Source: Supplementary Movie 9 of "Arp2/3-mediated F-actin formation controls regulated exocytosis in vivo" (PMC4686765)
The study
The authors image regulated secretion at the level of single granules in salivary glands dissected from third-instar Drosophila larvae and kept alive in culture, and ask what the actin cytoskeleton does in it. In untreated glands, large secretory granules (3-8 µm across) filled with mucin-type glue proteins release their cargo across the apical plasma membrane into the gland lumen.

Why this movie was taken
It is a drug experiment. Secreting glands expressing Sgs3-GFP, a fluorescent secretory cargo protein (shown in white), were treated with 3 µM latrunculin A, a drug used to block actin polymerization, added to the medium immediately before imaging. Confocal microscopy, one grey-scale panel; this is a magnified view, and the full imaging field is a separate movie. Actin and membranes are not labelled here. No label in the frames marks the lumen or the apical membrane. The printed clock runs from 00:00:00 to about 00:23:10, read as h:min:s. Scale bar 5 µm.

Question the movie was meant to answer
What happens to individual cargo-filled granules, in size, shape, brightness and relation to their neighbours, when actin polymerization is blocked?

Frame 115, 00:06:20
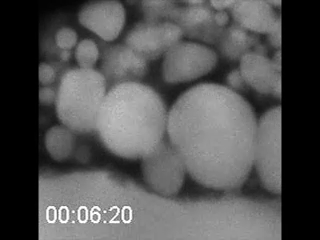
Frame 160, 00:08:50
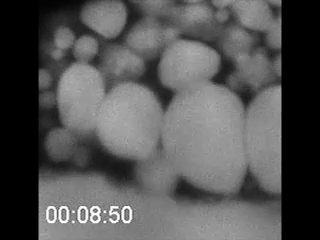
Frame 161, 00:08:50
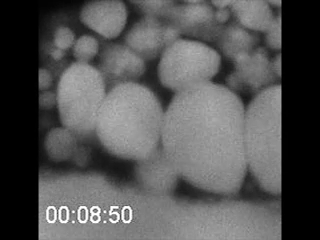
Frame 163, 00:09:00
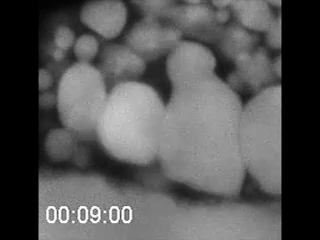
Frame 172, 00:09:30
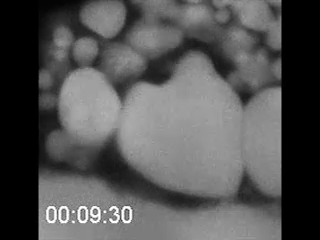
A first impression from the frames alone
A granule that had dimmed for eight minutes re-brightens as it fuses with a dimmer partner. Seen: this granule starts as the brightest and dims steadily to about luminal level by 08:30, while the lumen holds its signal. At 09:00 it brightens by about a sixth in one 10 s step, most strongly on the side away from the junction, as its boundary with the dimmer compound granule is lost; the signal then evens out by 09:30. Inflow from a dimmer partner cannot raise its signal. Established: glue granules acidify as they mature, which quenches GFP. Inference: if the early brightness meant a neutral, already opened granule, the later dimming could be resealing and re-acidification, and the flash a second neutralisation. That would be transient, resealable fusion when new actin is blocked, with fused granules regaining proton pumping. Alternatives are an unseen donor at another depth, a focal shift, or shape change bringing brighter cargo into the plane.

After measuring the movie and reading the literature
Dimmed glue granule re-brightens as it fuses
In a fly salivary gland with actin assembly blocked, one cargo granule that had lost about a quarter of its glow brightened by 17% in a single 10-second step as it joined a larger granule; this resembles the flash granules give when they open, but whether the granule had opened, closed and reopened was not tested.

What would decide the matter is missing: the movie has no pH-insensitive tag, luminal tracer or depth stack. What follows separates the flash, which is seen, from its cause, which is not tested.

A glue granule carries mucin tagged with GFP, which dims in acid. One granule, brightest at the start, fell from 212 to 159 grey levels in nine minutes, mostly between two and four minutes, then rose to 183 in one 10 s step as its border with a compound granule was lost. The drift-corrected step is 1.17; earlier steps were 0.995 +/- 0.009. The field did not brighten, and two of two unfused granules stayed flat while it dimmed. The separately encoded full view shows the same event.

Such flashes are ordinary. In the untreated gland, four of four events measured show one; in the clearest, cargo jumps from 102 to 142, returns to 99, and only then does actin rise. Two granules joining others under latrunculin jump 31% and 38%. In cytochalasin D a dim granule rises from 119 to 196 on merging and overtakes its recipient. The source paper's legend uses an Sgs3-GFP intensity change to mark fusion, and acid quenching of this cargo is published. Neutralisation is therefore a reasonable inference.

Resealing is weaker. Four granules re-brighten: three in this one gland and one in cytochalasin D. Of these, one has a visible joining partner, and one grows in area as it re-flashes. The cytochalasin granule shows two flash-then-swell cycles 130 s apart with no partner in plane, but it fell only from 154 to 149 before reaching 169, so lost and regained brightness does not explain it. The featured granule's first opening was never seen, and an adjacent dim granule brightened at 8:40-8:50 and disappeared at the flash. Because dim can mean quenched, the first reader's argument that a dimmer partner cannot raise the signal fails. Nor is dimming a general sequel: another bright granule held about 200 for twenty minutes.

Reopening itself is known. A 2023 study of this gland reports repeated fusion of the same vesicle in 23% of wild-type events and 42-50% when Arp2/3 is reduced, scored by swelling. What may remain new is the drug setting and a cargo re-flash at contact with a compound granule. I put a donor merger at about 45%, resealing at 25%, first opening at 15%, and focus or shape at 15%.

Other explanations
Shares with resealing (25%) sum to 100%.
A. Hidden or neighbouring donor merges and its quenched cargo lights up; no resealing (about 45%). For: adjacent dim granule brightens at 8:40-8:50 and vanishes at 9:00; a dim CytoD partner overtakes its recipient on merging, so 'a dimmer partner cannot raise the signal' is false in general; the right-hand granule re-flashes as a partner joins; CytoD's second flash exceeds its first. Against: near-uniform rise, including the pole far from the donor; no donor seen in plane in CytoD.
B. First opening only; the granule was unusually bright and closed from the start (about 15%). For: no earlier opening in the 3.3 min pre-history. Against: brighter than the flashed granules; 2 of 2 unfused granules did not dim.
C. Focus or shape change (about 15%). For: outline moves several pixels; no z-stack. Against: uniform ratio in a granule about 10 um wide, neighbours unchanged.
For the dimming alone: bleaching is disfavoured in Movie 9 by the two flat granules, though unfused granules do fade in CytoD (122 to 97 and 129 to 96). Cargo loss through an open pore could explain dimming toward compound level, but then a pH flash would need the pore to have closed. Codec or splice artefact is excluded by Movie 10.

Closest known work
PMC10501449 (J Cell Biol 2023; opened), nearest. Same gland and Glue-GFP; kiss-and-run with multiple cycles of fusion and detachment, detected by vesicle swelling; the same vesicle refuses at about 1 to 11 min; 23% of events in wild type, 50% in Arp3 knockdown, 42% in 100 uM CK666. Left as new: latrunculin/cytochalasin setting, re-flash of cargo GFP, and contact with a compound granule rather than the apical membrane; none of these proves reopening.
PMC9813115 (opened): Sgs3-GFP is quenched as glue granules acidify; no reversal at fusion found in passages read.
PMC4686765 (source, opened): intensity change marks fusion.
PMC10038153 (opened): Sgs3-GFP expulsion timing; no re-brightening found in passages read.
PMC4169479 (abstract only): Weibel-Palade bodies swell and retain cargo after transient fusion.

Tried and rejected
Global gain or focus change, swelling dilution before the flash, bleaching (in Movie 9) and encoding artefacts were tested and disfavoured. Watershed outlines after 9:00 were not used for this granule because it merges. The detector on Arp3 RNAi returned scores of motion hits: neither support nor absence. Late main-movie hits near x 60-110 follow an out-of-focus granule and were not counted. The first alignment to Movie 10 was poor and replaced. The two CytoD flash-then-swell cycles were first taken as the strongest support for re-acidification; dropped as such because brightness barely fell between them (154 to 149).

